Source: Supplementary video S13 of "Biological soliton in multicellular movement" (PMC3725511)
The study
The authors film starved cells of KI-5, a mutant of the social amoeba Dictyostelium discoideum that lacks chemotaxis and does not aggregate normally. On agar, after the bacterial food runs out, these cells gather into arc-shaped moving multicellular groups. The authors ask how these groups form, move and interact.

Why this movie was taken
It follows individual cells, at higher magnification, when two independent moving groups run into each other. KI-5 cells were transformed with a monomeric red fluorescent protein (RFP) vector. This is the fluorescence recording, shown in greyscale: bright spots are RFP-expressing cells, and brightness reports RFP level, not a signalling activity. Weakly expressing or unlabelled cells may be hard to see. The supplement pairs it with a phase-contrast video (S12). Single panel with black side borders; no clock or scale bar is visible in the frames supplied. About 75 min of real time is compressed to 6 s (180 frames, about 82 distinct, so many are repeats).

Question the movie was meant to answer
How do individual cells move before, during and after two moving groups meet, and what becomes of the groups?

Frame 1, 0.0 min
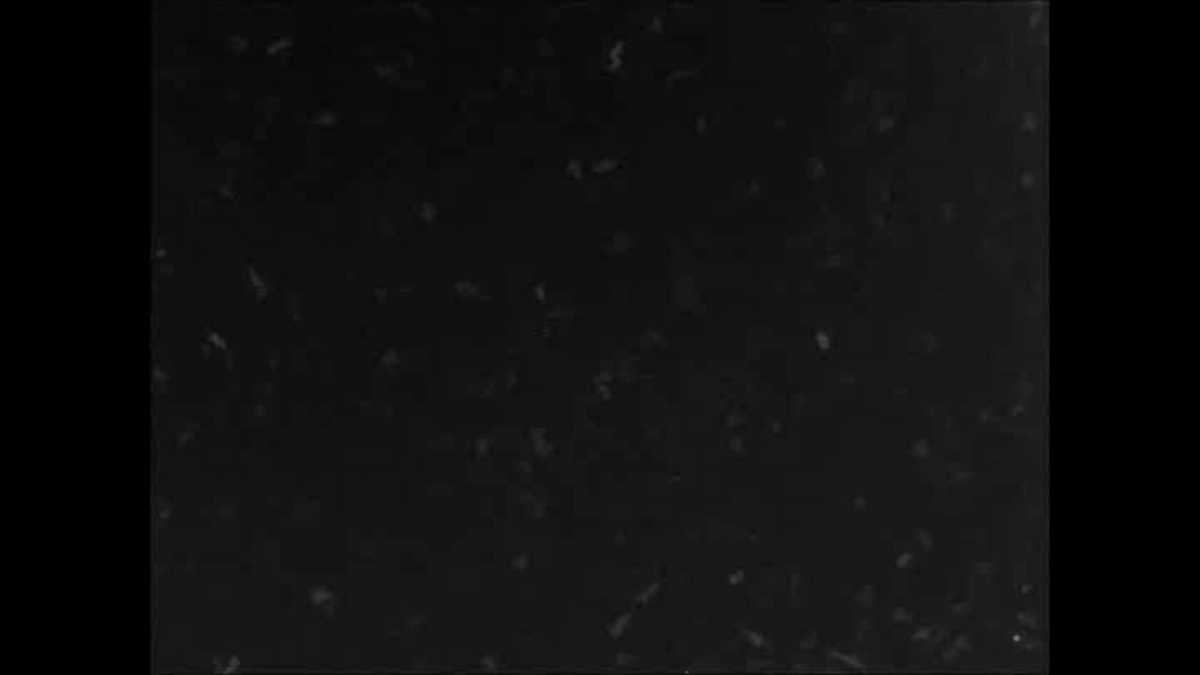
Starved KI-5 amoebae have to organise themselves here without the usual guide. In wild-type Dictyostelium, starving cells relay pulses of cAMP and crawl up the gradient into mounds. KI-5 lacks chemotaxis, yet its cells still crawl by actin-driven protrusion at the front and myosin II contraction at the rear, and they still touch and adhere. Groups that hold together and travel as arcs therefore probably rely on short-range contact cues. In later work on this mutant, cells follow the tail of a neighbour, as wild-type cells do in streams (PMC7213982). A collision tests this: if contact sets direction, cells meeting head-on must turn, stop, merge or pass through one another.

At this moment the RFP-expressing cells are scattered, and no arc-shaped front can be made out. Some are compact and others elongated, as polarised crawling amoebae are, but their long axes point in various directions, so no shared heading is evident. Two elongated cells lie nearly end to end near the lower edge, which could be contact following or chance. The labelled cells are only a sparse sample: the paired phase-contrast recording shows the same agar well covered by clumps and sheets of cells, so a labelled cell that looks alone usually has neighbours. A single frame cannot show who is moving where.

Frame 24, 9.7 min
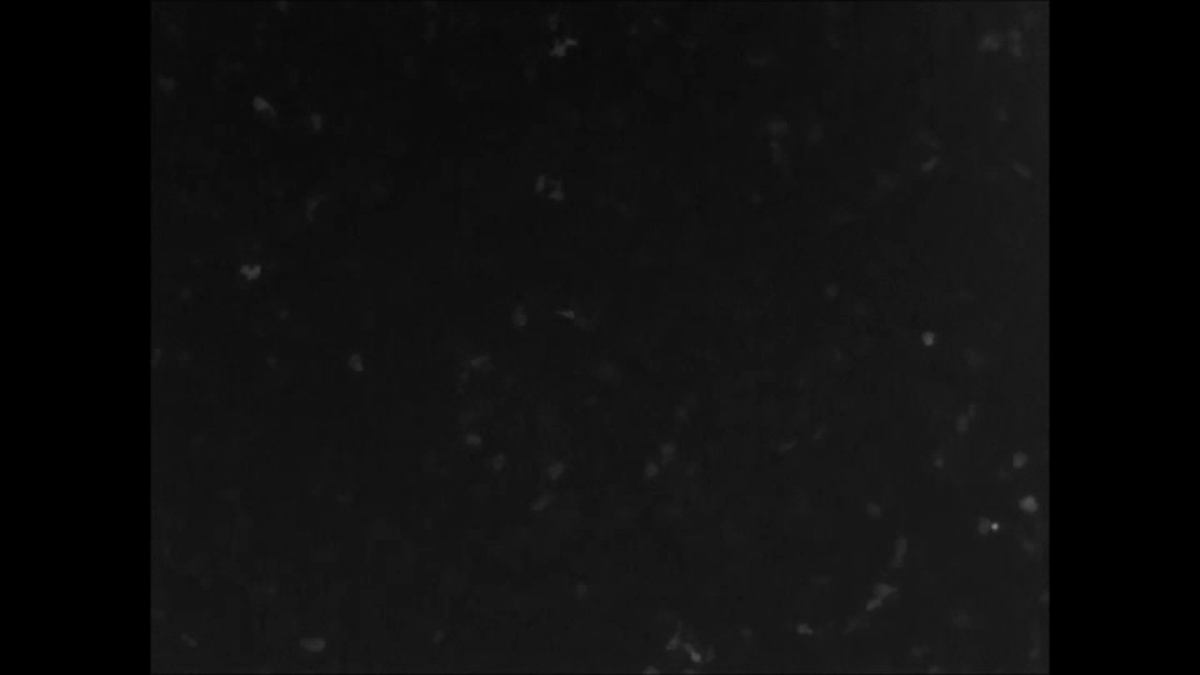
The cells crawl actively but share no common heading. Averaged over the labelled cells, the steps from one minute to the next cancel out, although single cells cover up to about a body length per minute. One labelled cell in the upper left half travels steadily down-field for several body lengths in under 10 min, while a bright cell in the right half turns and heads toward the right edge and others drift the opposite way. Sustained, independently steered crawling like this shows that KI-5's motility machinery works. It also fits later tracking of this mutant, in which cells outside travelling bands wander without a preferred direction (PMC7213982).

Cells that meet tend to stay together for minutes. Near the left edge two cells converge by about 3 to 5 min, shift around one another, and end pressed together. Another pair, in the upper middle, separates, re-meets by about 6 min and moves off side by side. Adhesion probably holds such pairs while their protrusions reorient.

In the lower right, scattered cells close up and by 9.7 min form a loose, roughly end-to-end file. This could be contact following, but no arc or collision between groups is yet discernible.

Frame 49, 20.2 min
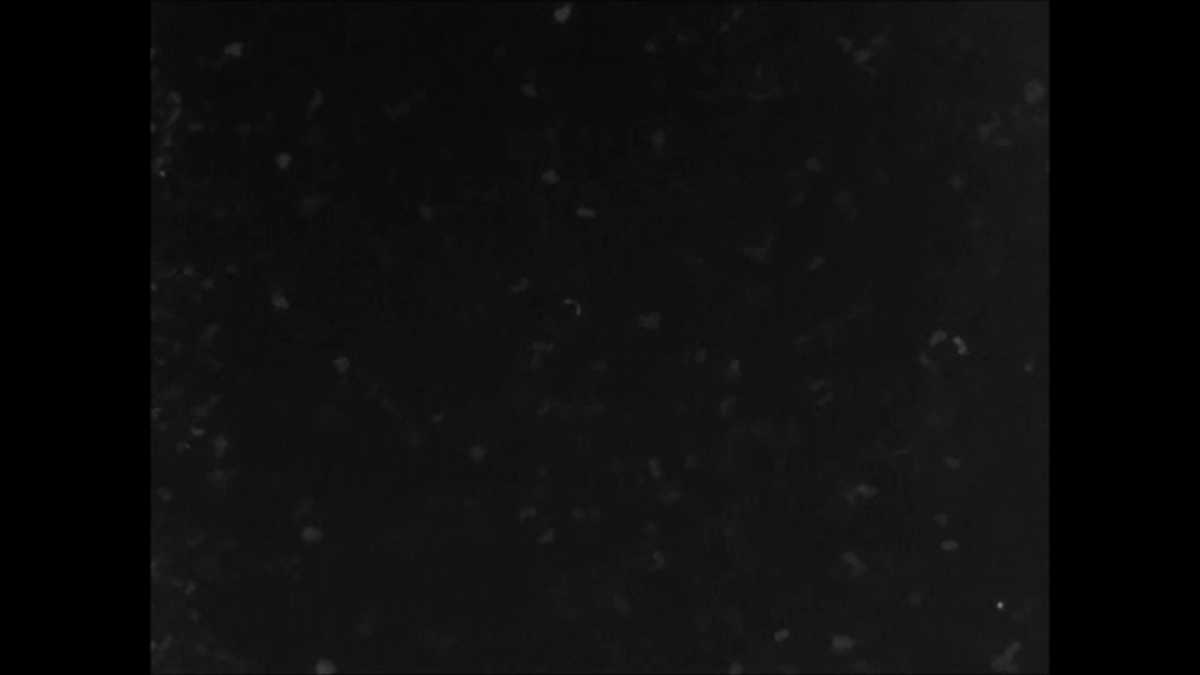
A dense group is now entering from the left edge, and its cells already share a heading. That margin was nearly empty of labelled cells until about 15 min. Cells appear midway along it by 17 min, and by 20 min they line most of its height, more closely spaced than anywhere else. From about 17 min the labelled cells on this margin mostly step inward, by somewhat less than a body length per minute, whereas labelled cells in the rest of the field have shown no net direction. Order and crowding therefore arrive together, as expected if frequent contact aligns the cells.

Ahead of the group, contacts remain short-lived. The pressed-together pair near the left edge came apart by 13 min, and the upper-middle pair by 17 min, so adhesion alone does not lock cells into a shared course. The lower-right file I read as possible contact following bunched, rearranged and largely dispersed by 20 min, so it was not the start of a front. On the right, two bright cells meet by about 15 min and stay close neighbours. Contact following may need higher density to persist. No collision is visible yet.

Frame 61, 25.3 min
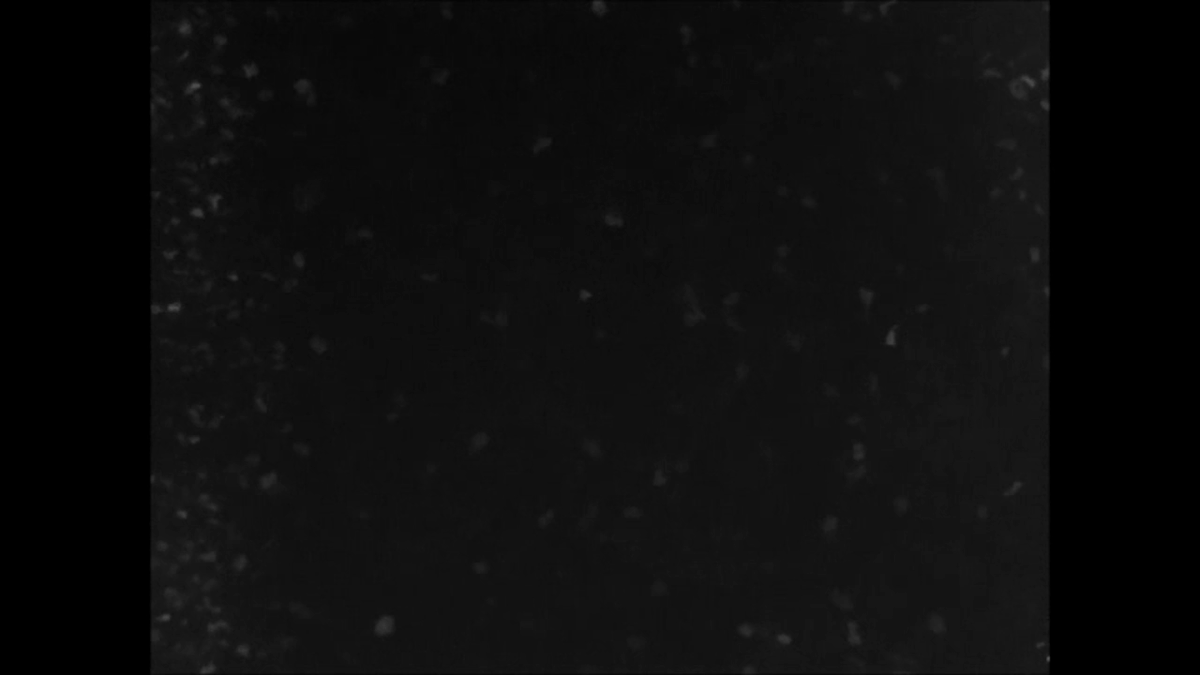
The group from the left is now advancing as a broad front and keeps the inward heading it arrived with. From 22.8 to 25.3 min, three bright members of its upper half move inward along nearly parallel paths at about one body length per minute, and two of them stay neighbours throughout. The front deepens from a sparse fringe to a band of many cells along nearly the whole left margin.

Cells ahead of it do not join this heading: one drifts upward, another edges back toward the group. That contrast argues against a field-wide cue and suits local alignment, probably through frequent contacts among crowded neighbours. Many of those contacts must be with unlabelled cells.

On the opposite side, labelled cells gather along the upper right edge by 24 to 25 min, possibly the second group arriving. The neighbouring bright pair on the right has already travelled several body lengths leftward together. The groups remain far apart.

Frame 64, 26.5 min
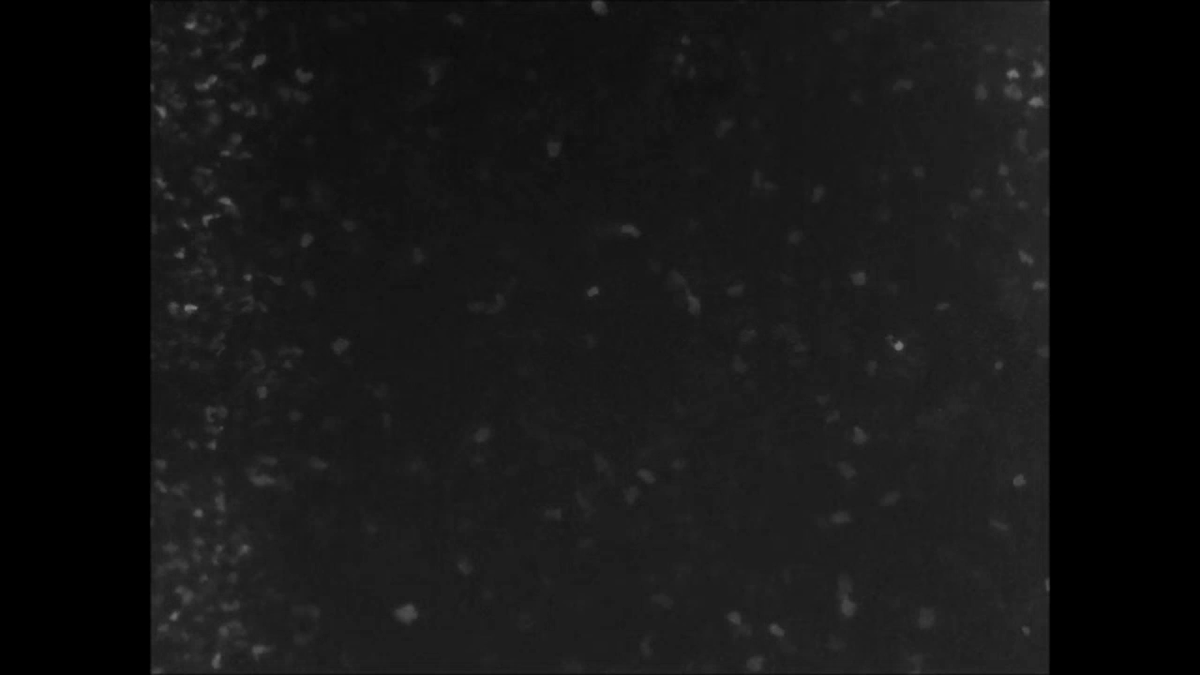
The left group keeps its inward heading. The bright cell halfway down its margin and the small cluster below it each advance roughly one body length between the two frames, matching the earlier pace. Their similar displacements fit actin-driven crawling aligned among crowded neighbours. Cells and background brighten together, so the fuller-looking front partly reflects better detection rather than more cells or higher RFP expression.

The contrast with cells ahead of the front holds. Several of them, including a large cell near the lower edge and three toward the centre, happen to shift away from it, but others move back or sideways, and the labelled cells ahead show almost no net movement as a population. So nothing suggests that the front drives them forward, or that they share its cue.

Near the opposite edge, the upper clump resolves into several distinct cells, while two cells below it edge inward. This is consistent with a second group arriving, but a coherent front is not yet established. The groups remain far apart.

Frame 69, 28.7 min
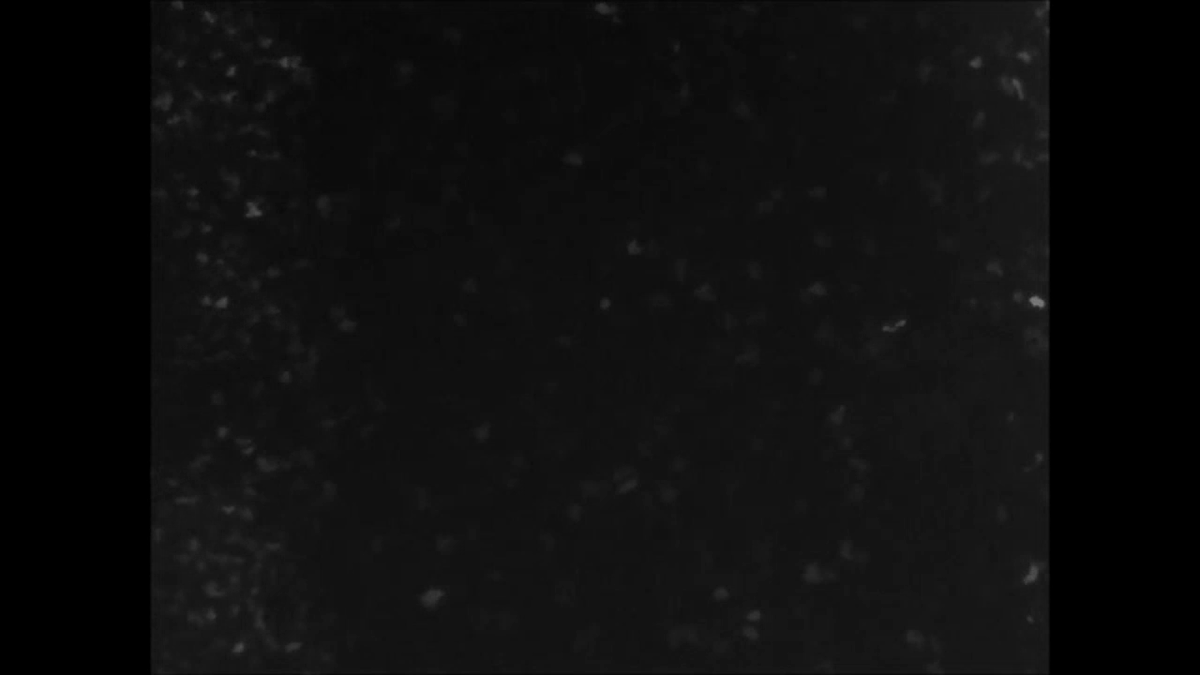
The left group advances without losing its internal arrangement. Two neighbouring cells midway down its margin travel inward together for about two body lengths, close to the earlier pace, while just above them two others also advance and press together. Moving as neighbours at matched speed suits contact-supported alignment, though a shared heading alone could keep cells together.

Ahead of the front, the large lower cell and three central cells again shift inward, while a cell between them barely moves and others move mainly sideways. Taken together, the labelled cells ahead advance by less than half the group's step, with headings scattered in every direction, so this is at most a weak bias. The front should gain on them.

On the opposite side, bright cells enter at the middle and lower edge, and one cell just inside it moves inward, strengthening the case for a second group arriving. A bright, compact cell in the right half elongates and then swings its long axis, probably repolarising. A wide gap still separates the groups. The whole field dims, so fainter cells do not indicate RFP loss.

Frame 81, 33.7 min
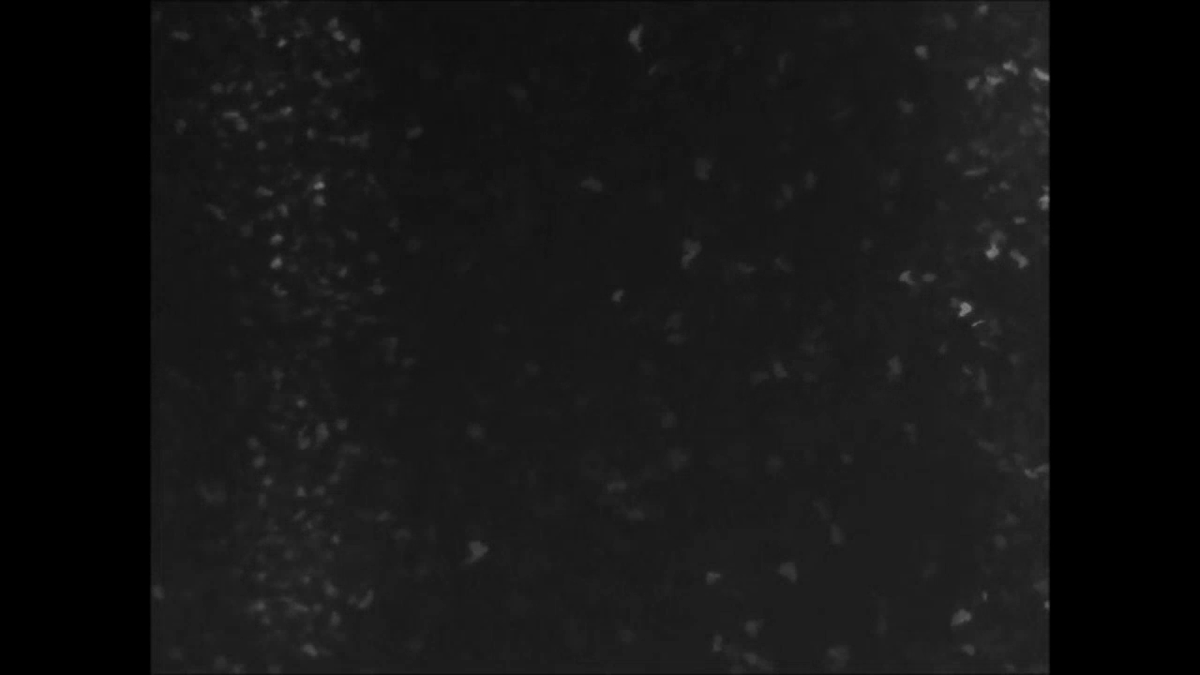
The left group now shows a rear as well as a front: it travels as a band with its own limits. Its lower half has pulled clear of the margin it lined at 28.7 min, and few labelled cells stay behind; stragglers are commoner in the upper half. The leading edge has advanced several body lengths at roughly the earlier pace. For the rear to keep up, trailing cells must share the heading, perhaps held by adhesion and by following neighbours, though hidden cells could remain behind.

A second group is now entering from the opposite side, as earlier notes suspected. Labelled cells crowd the upper two-thirds of that edge, and its brightest cell crawls inward for several body lengths, briefly stretching out a thin tail that probably reflects slow rear detachment. The elongated cell ahead of it turns and moves mostly sideways, and one arriving cell draws up behind it, possibly contact following. Some central cells barely move, so the left front is gaining on them. The groups have not met.

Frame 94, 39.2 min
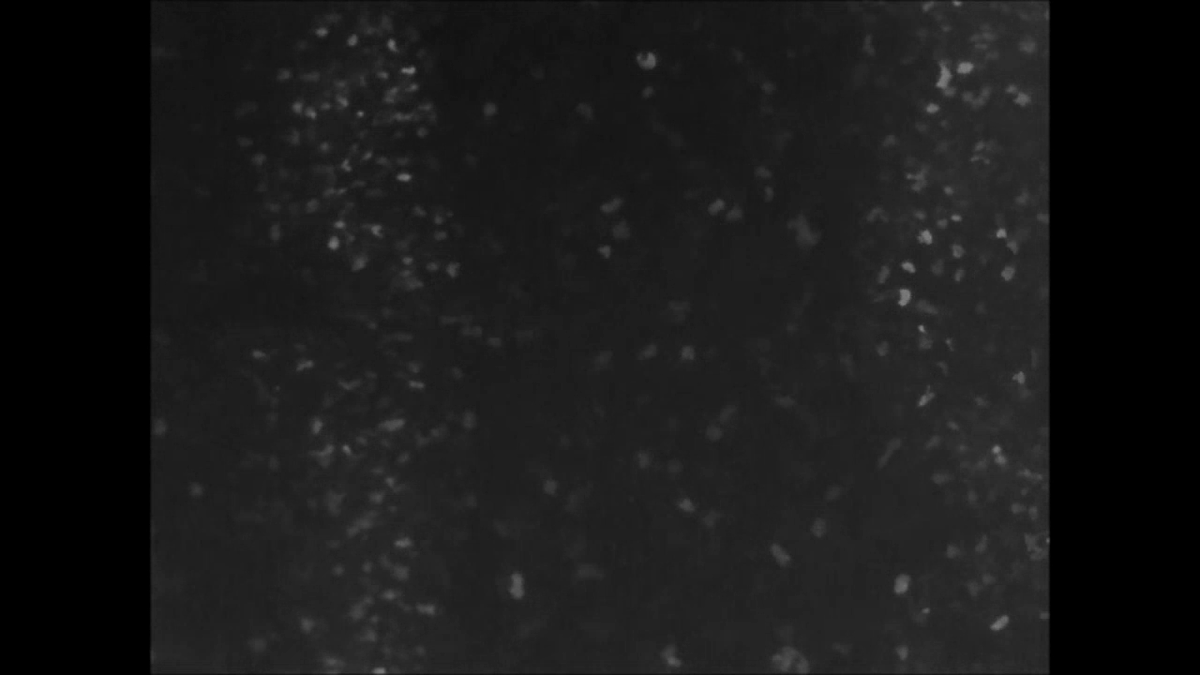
The two groups are now closing on each other. The left band keeps its width, front and rear each advancing roughly five body lengths, close to the earlier pace, so its cells still share one heading. Its middle is more sparsely labelled, with a few cells out ahead, but both halves keep step.

The second group now has a moving front of its own, a broad band along most of the opposite side. Two bright neighbours in it line up end to end by 36 min and travel inward in file, as contact following would produce, though they are more loosely spaced by the end.

The elongated cell ahead of this front lingers and slips back until the group's brightest cell draws alongside at about 37.5 min; it then turns and moves inward with it. Contact may have recruited it, although hidden neighbours or a spontaneous turn could also explain this. The left front gains only slowly on the large lower cell, which still moves away from it. Scattered cells fill the narrowing gap, and the groups have not met.

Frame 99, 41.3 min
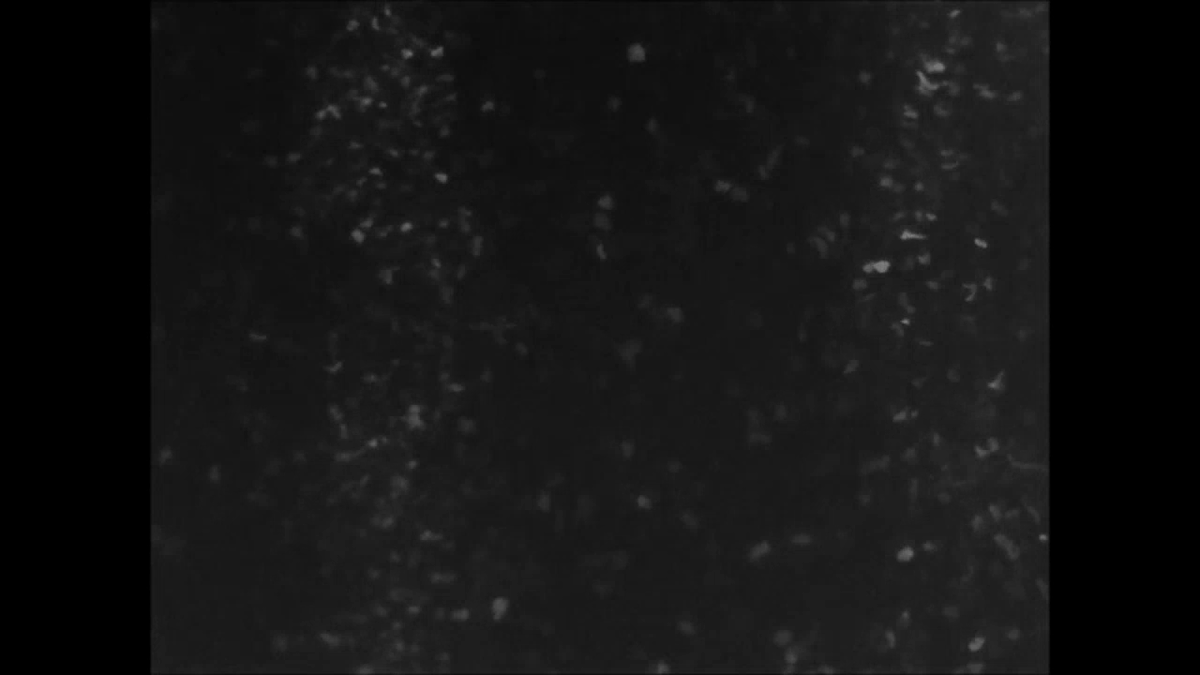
The two groups keep converging without having met, and each holds its shape as it goes. Several cells in the left band have all shifted inward by roughly two body lengths, close to the earlier pace, so their shared heading persists.

In the second group, two bright cells at the front, initially offset, close up by 40 min and by 41.3 min lie end to end along the direction of travel. Just behind them, another cell or tight pair stretches along the same axis. This suits contact following, with actin-driven fronts pushing inward behind a neighbour's tail, though crowding alone could align cells.

Between the groups, contact does not impose that heading: three central cells line up roughly end to end across the groups' path, and another pair merges outlines, then resolves into two cells, barely advancing. The large lower cell, long retreating from the left band, now turns back and nearly reaches it, so nothing visible consistently drives cells ahead of this front away.

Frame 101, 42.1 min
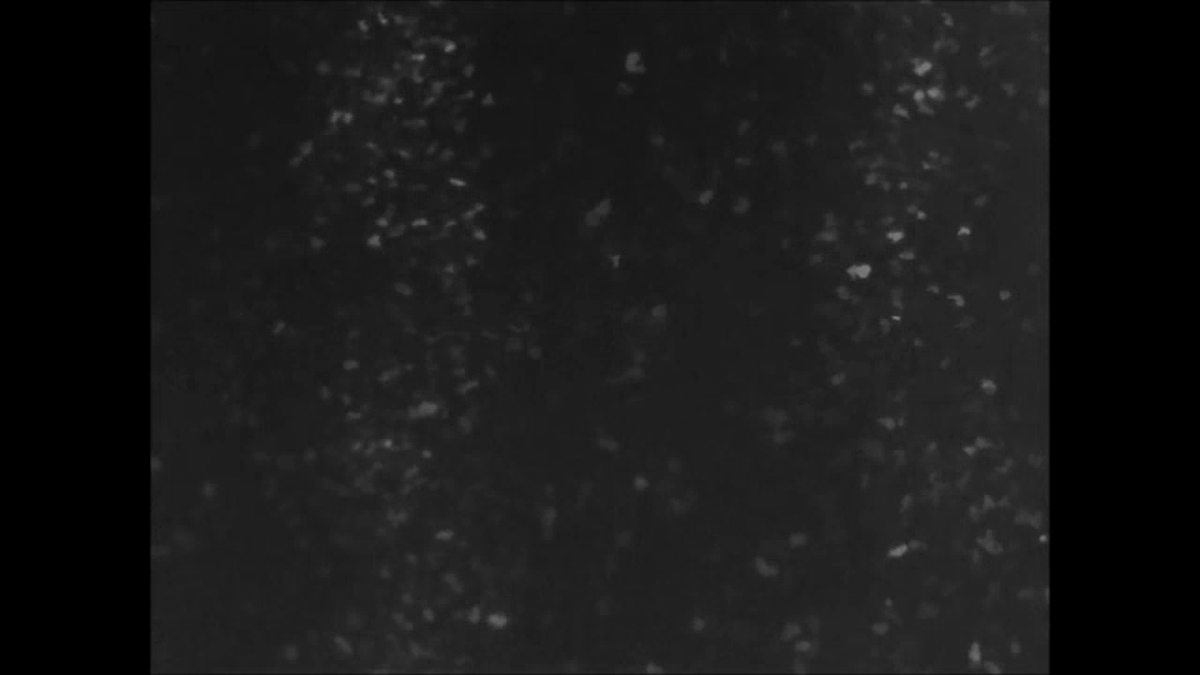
Both groups keep advancing toward each other at about one body length per step, so neither yet responds visibly to the other. In the left band, several cells in the upper half shift inward by similar amounts and keep their relative positions, as expected if crowded neighbours share a heading.

In the second group, the two bright cells at the front stay end to end while both move inward, so their contact has survived travel, as contact following would allow. The cell behind them draws in its narrow end and becomes compact as it advances, probably because myosin II contraction retracts its rear. Lower members of this group advance less, so its pace is uneven.

Contacts between the groups remain temporary. The central trio breaks up: two cells press into one elongated outline and the third separates, while a nearby pair also parts. The large lower cell has stretched along the left band's axis as a band member closes in behind it, but it has not yet followed that heading. The groups have not met.

